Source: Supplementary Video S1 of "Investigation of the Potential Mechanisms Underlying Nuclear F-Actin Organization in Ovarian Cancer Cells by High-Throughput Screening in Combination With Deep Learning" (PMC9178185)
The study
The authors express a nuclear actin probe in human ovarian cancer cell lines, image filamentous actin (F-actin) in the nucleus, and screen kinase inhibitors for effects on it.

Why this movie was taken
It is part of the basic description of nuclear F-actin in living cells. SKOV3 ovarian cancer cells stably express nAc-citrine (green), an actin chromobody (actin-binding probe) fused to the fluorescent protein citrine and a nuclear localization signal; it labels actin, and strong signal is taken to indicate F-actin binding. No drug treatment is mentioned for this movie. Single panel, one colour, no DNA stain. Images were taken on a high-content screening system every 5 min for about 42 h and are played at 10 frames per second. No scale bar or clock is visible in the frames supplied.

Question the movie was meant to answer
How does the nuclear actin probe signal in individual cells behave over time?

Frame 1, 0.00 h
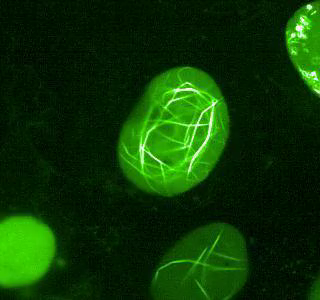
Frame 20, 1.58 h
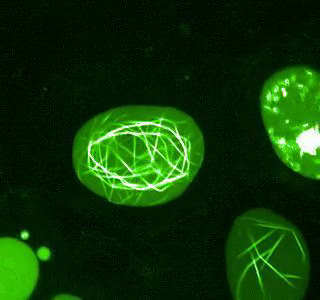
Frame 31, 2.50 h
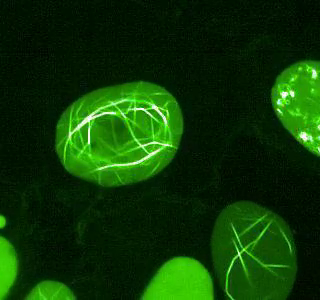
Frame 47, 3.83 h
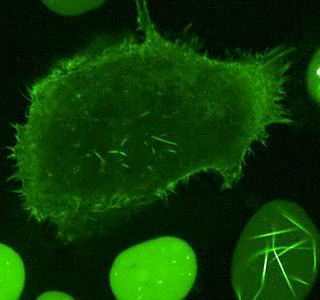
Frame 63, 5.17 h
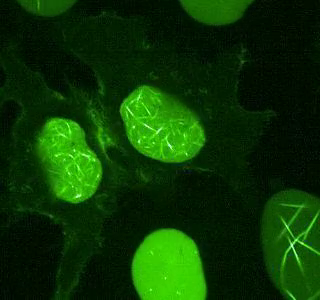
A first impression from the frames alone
A filament-rich state returns in both daughters although the mother's scaffold was dismantled. Seen: the mother's cage becomes scattered rods that are then gone, yet both daughter nuclei hold many filaments as soon as they refill with probe, and both stay filament-rich. The filament-free cell below divides near frame 369 and gives a filament-free nucleus. Inference: what passes through mitosis is probably a cellular setting (cofilin, importin-9, exportin-6, formin, cross-linker or probe level) and not the structure, a form of non-genetic memory. Counter-evidence: the dim nucleus with a few filaments gave two faint nuclei without clear ones.

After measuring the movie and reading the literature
Sister nuclei rebuild matching actin filaments after division
In three of the four dividing cancer cells seen with thick nuclear actin filaments, the filaments vanished in mitosis and both daughters rebuilt them to a similar early extent, but four of those six daughters later thinned clearly or faded almost to nothing, so this is early sister resemblance and not shown to be lasting memory.

The test that would settle inheritance, sisters against brightness-matched unrelated pairs, could not be run: there are three well-followed filament-bearing pairs, one per movie, with different display scaling. No regulator was imaged. What follows is counted description plus inference.

In S1 a SKOV3 cell with a dense nuclear actin cage enters mitosis. The cage breaks into short rods as the envelope opens and none remains within about 20 minutes (frames 45-49). About an hour later both new nuclei refill with probe and a fine filament mesh. Sister filament indices are then equal (0.110 and 0.110). The observation is confirmed.

It repeats in S2 (0.214 and 0.197) and S3 (0.088 and 0.092). In S3 the nuclei refill smooth before rods appear, so visible structure is rebuilt, not carried over. In all, both daughters were filament-bearing in three of four thick-filament mothers. The fourth, at the edge of S3, gave only specks and short lines while in view. A weak-filament mother in S2 gave a daughter with a fine mesh. Three near-free mothers gave five daughters without clear filaments, though their first hour or so is blurred. The first reader's counter-example is out of focus.

The "memory" reading is only partly supported. S3's mother had no filaments for about 100 frames and switched on hours before dividing; her daughters faded together towards baseline within about 8 h. S1's daughters thinned and never rebuilt the cage. S2's kept filaments but drifted apart. What is seen is early resemblance within a family, not a fixed identity.

I favour passive sharing of cytoplasm between sisters, at about even odds. A general burst of nuclear actin at mitotic exit (cited) probably supplies the early mesh and is not excluded as more. Inherited probe level is not excluded either: brightness and index correlate in S2 and the brightest S3 nuclei are caged. Against it, S1 shows the opposite trend, and in S3 the mother switched on at steady brightness and one daughter lost filaments while brightening.

The source paper uses these movies only to say filaments are long-lived; Figure 1 and Supplementary Figure 1 show no divisions. Figures 2-3 and Supplementary Figures 2-3 were not opened; their captions concern other experiments. Nearest precedent: Kalendova 2014, where nuclei of binucleate cells always matched but filament-bearing cells were not seen to divide. What remains new is that such cells here divide and rebuild filaments in separated daughters.

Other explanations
1. General actin burst at mitotic exit, regardless of the mother (about 20% as main cause; very likely contributes to the early mesh). For: rods appear as nuclei refill; D's daughter gained a mesh from a weak mother; E's filaments fade. Against: filaments last over 35 h in A; near-free families show none once in focus. Not excluded: B, F and G are blurred for up to about an hour after division.
2. Inherited probe level (about 15%). For: sisters share brightness (C 52/51, E 69/74, F about 41/41); in S2 brightness and index correlate (0.52), and the brightest S3 nuclei (about 130-143) are the caged ones. Against: in S1 the correlation is -0.42, and a filament-free nucleus (175) is brighter than the caged mother (139); in S3 it is only 0.13, E's mother switched on at nearly steady brightness (67 to 70), and one daughter lost filaments while brightening (73 to 103). Correlations pool repeated nuclei, so they are not independent.
3. Chance or selection of showy cells (about 12%). The paper gives about 28% of SKOV3 cells positive (Fig. 1C, read by eye), but the movies were chosen as representative examples.
4. Remnants below resolution seeding regrowth (about 3%).

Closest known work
Nearest opened: PMC4110419 (Kalendova 2014). Same: in binucleate U2OS cells both nuclei always had the same pattern of EN-actin, filamentous or homogeneous, and filament formation was not connected with EN-actin level. Differs: overexpressed NLS-actin, nuclei sharing one cytoplasm, and no filament-bearing cell seen to pass through mitosis. Left as new: live cells with thick nuclear filaments that divide, lose them and rebuild them in two separated daughters (3 families), with later fading.
PMC8067577 (review, opened), citing Baarlink 2017: F-actin forms in daughter nuclei at mitotic exit. The original was not found in the search and not read; whether it compares mothers with daughters is unknown to me.
PMC10214854 (abstract only): zebrafish nuclear actin accumulates in interphase, patches remain near condensing chromosomes.
PMC7932692 (abstract only): bacterial sister-cell inheritance; general concept.

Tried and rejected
First reader's counter-example pair: out of focus. First segmentation run gave no output, redone on alternate frames. Automatic tracks of the two F daughters merged onto one nucleus; values taken by position instead. G daughter readings at frames 465-485 (up to 0.15) are raised by blur; 489-497 (0.037-0.041) used for one daughter, the other judged by eye. A pair near the top of S2 (frames 17-29, 0.054-0.074) looks filament-free, with dark creases raising the index, and its mother was not seen; not counted. Sister-versus-random test not run. My earlier draft wrongly corrected the first reader's frame 369 for cell B; that correction is withdrawn.

